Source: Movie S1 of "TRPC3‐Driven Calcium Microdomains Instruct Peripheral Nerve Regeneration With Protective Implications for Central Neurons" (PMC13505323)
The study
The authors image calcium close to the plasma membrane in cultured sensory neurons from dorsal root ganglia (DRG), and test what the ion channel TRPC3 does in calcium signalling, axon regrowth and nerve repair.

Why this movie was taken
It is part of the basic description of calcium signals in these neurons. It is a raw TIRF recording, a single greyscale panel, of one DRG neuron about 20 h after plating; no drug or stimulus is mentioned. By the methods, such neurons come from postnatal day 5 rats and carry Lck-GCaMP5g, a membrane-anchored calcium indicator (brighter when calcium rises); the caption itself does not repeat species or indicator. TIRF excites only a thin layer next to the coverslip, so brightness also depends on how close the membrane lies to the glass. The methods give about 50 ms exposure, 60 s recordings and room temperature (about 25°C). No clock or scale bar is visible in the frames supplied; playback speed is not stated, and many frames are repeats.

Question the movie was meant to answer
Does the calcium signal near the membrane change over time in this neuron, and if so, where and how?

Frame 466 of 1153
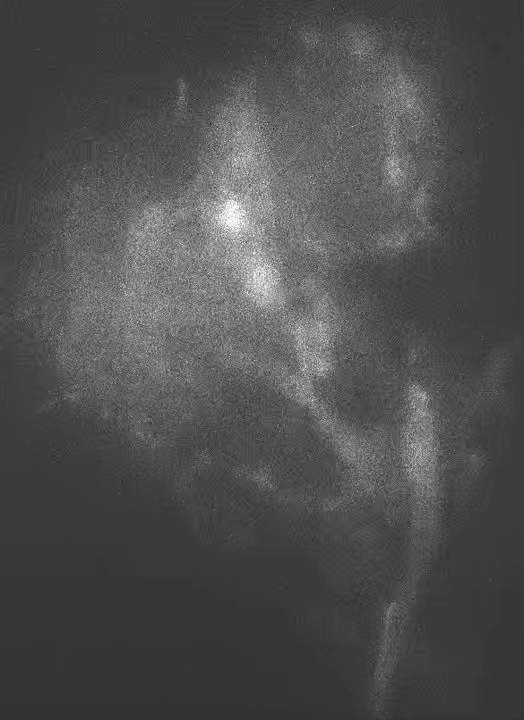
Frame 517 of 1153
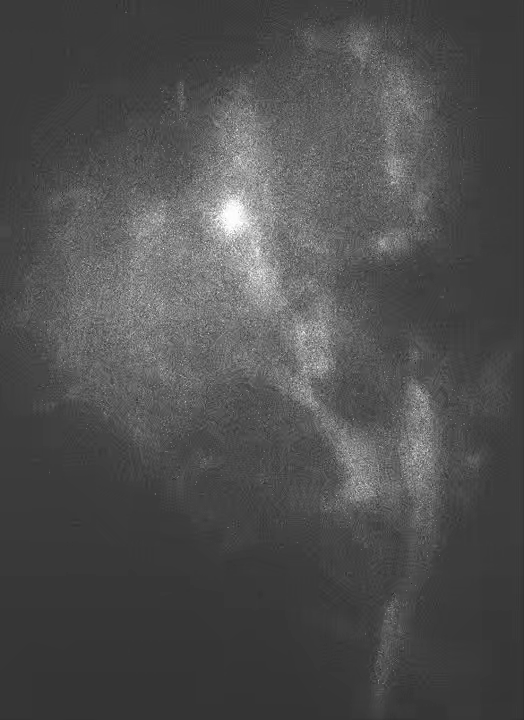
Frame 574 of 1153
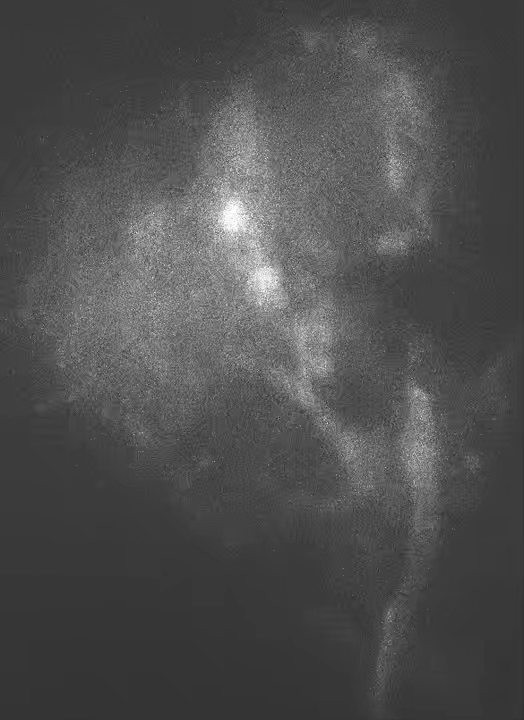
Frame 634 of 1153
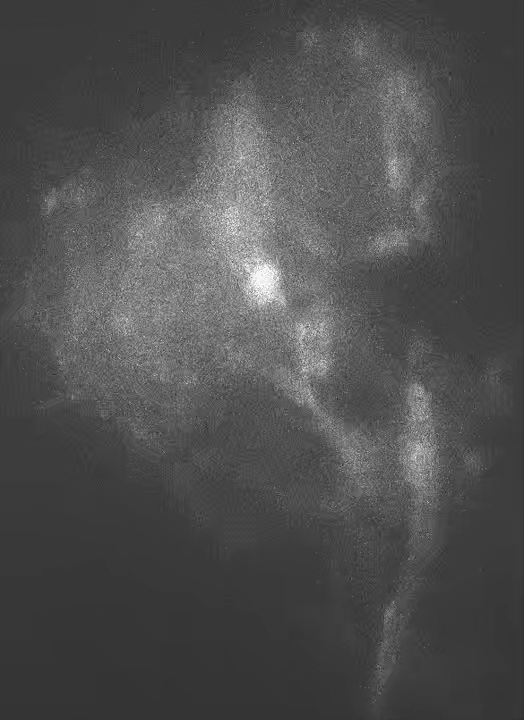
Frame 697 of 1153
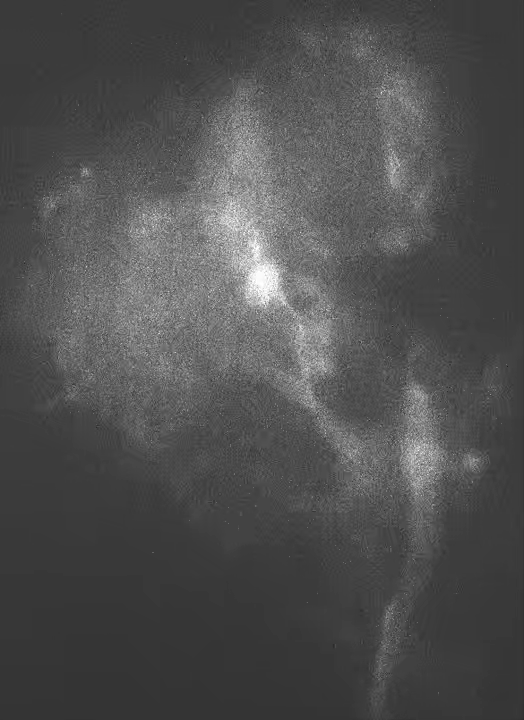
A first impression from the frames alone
Compact near-membrane calcium sources stay on for many seconds without spreading, in a neuron with no stated stimulus. Seen: the mid-band spot is on from about frame 463 to 595 and the lower spot from about 560 to 763, in fixed positions, while the adjacent band changes little. If the file spans the stated 60 s, these runs last roughly 7 and 10 s. Established: single sparks, puffs and channel openings usually last milliseconds to hundreds of milliseconds, and free calcium and a lipid-anchored indicator can both diffuse. Inference: a plateau this long and compact needs continuous or rapidly repeated supply balanced by local clearance, or a barrier around the site. It could be a persistently open channel cluster or a standing ER-plasma membrane junction. Sustained local plateaus are a different signal class from sparks and may be the most notable feature here.

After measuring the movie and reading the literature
Calcium hotspots stay lit for several seconds
In one unstimulated cultured sensory neuron, two patches about 3.5 micrometres wide under the cell body repeatedly brighten for anything from a few tenths of a second to about ten seconds, most likely as long versions of the spontaneous calcium hotspots that the paper already describes.

No drug, no calcium-insensitive marker and no FRAP exist for this cell, so what follows establishes what is seen and only suggests why.

Sensory neurons in culture make spontaneous patches of raised calcium under the membrane. The first reader saw two such patches stay on for many seconds without growing. In this one cell that is correct: the mid patch is on for 6.8 s and the low patch for 9.7 s. The clock is sound, because Fig. S1 shows this cell with a 5 s bar and two of its traces match the movie by eye. The frames are not repeats.

Over the recording the two sites make 13 on-runs. Six last over 2 s, four over 4.5 s and four under 0.5 s. The lit core is about 3.5 um wide by my scale estimate. The mid patch keeps its place and width closely. The low patch is less tidy: its centre and shape shift by several pixels between events, and it switches on more slowly. A faint halo and a third site in between also brighten. The core is partly clipped at white, but unclipped rings stay raised throughout, with slow wandering.

The interpretation holds in part. Continuing or repeated supply, balanced by removal, is a fair inference. A separate signal class is not supported, since the same sites give runs from 0.2 to 10 s, though 13 runs cannot prove a continuum. A membrane barrier is not required. A bounded compartment is plausible: the profile is flat-topped, and the spots overlap patches bright at rest, though the overlap was judged only by eye. In cultured DRG neurons, neurites under the soma fill with calcium and confuse such imaging (PMC4337616). Membrane moving toward the glass is less likely but not excluded. The mid onset takes 0.3 s with no image shift, yet a 1.6 px shift brackets one low onset.

The source presents this movie as typical smCa, links the number of such regions to TRPC3, and plots several-second plateaus elsewhere in this cell and in another. I found no stated durations. Fig. 1D may show these very spots but was not available. The nearest paper opened, PMC7721441, reports TRP-dependent microdomains lasting 5.5 s on average at recurring hotspots in fly astrocytes.

Verdict: a real, timed example of a known kind of event in one cell. Movie S2 is the same recording, so nothing is replicated. An unclipped stack with a calcium-insensitive marker would settle most of what remains.

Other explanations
1. Membrane moving closer to the glass (about 15%). dF/F of about 0.5 needs an approach of only about 40-50 nm if the TIRF depth is about 100 nm (inference). For: no reference fluorophore; a 1.6 px shift brackets the low onset; the low spot's centre and shape vary. Against: mid onset in 0.3 s with no image shift, repeated return to baseline, similar width. Registration was sampled coarsely (about every 50-96 frames), so brief motion was not tested.
2. Calcium filling a bulb or neurite under the soma (about 45%, overlaps with the best explanation). For: spots lie along one bright band, flat-topped profile; PMC4337616 reports such processes under cultured DRG somata. Against: no process is seen directly; changing shape of the low spot.
3. Standing ER-plasma membrane junction or store-operated supply (about 10%). Untested here; the paper's class data favour TRPC3 entry.
4. Display clipping (under 5% for duration; likely for core flatness). Rings at 11-22 px stay raised.
5. Frozen or repeated frames (under 2%).
6. A signal class separate from brief events (about 10%). Against: same sites give 0.2 to 10 s runs. But 13 runs are too few to show one continuous distribution.

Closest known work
Nearest: PMC7721441 (opened). Spontaneous microdomain transients with membrane-anchored GCaMP5a in Drosophila astrocytes, TRP-channel mediated, mean full width at half maximum 5.5 s, recurring at hotspots. Differs: glia, not TIRF, TrpML. PMC4337616 (opened): TIRF sparklets from TRPV1 in DRG neurons, and under-soma processes that fill with calcium; differs: capsaicin-evoked, single-channel. PMC3974850 (opened): membrane sparklets in bladder muscle; its reference list names persistent sparklets from CaV1.3 (title only). PMC4061854 (opened): local growth-cone elevations of 21-203 s in hippocampal neurons. PMC7438061 (tried, no matching passage; abstract only). The source's reference 12, the earlier smCa paper, was not found, so it may already report long events. Left as new: only the durations at two soma sites of this one rat DRG neuron.

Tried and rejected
Duplicate frames (independent noise). Whole-cell brightness or bleaching as the cause (whole-cell mean 97-102 after the first frames). Hand-over between the sites: correlation -0.01 overall, -0.26 after frame 400, and both are on around 845-877, so not claimed. Quantal steps: core clipped, 8-bit compressed file. Movie S2 as a replicate: same recording. My earlier statement that drift does not coincide with switching is withdrawn: one low-site onset falls inside an interval with a 1.6 px shift. Not run: statistical test of baseline-patch overlap, gamma control for flat tops, fine-grained registration at each onset.

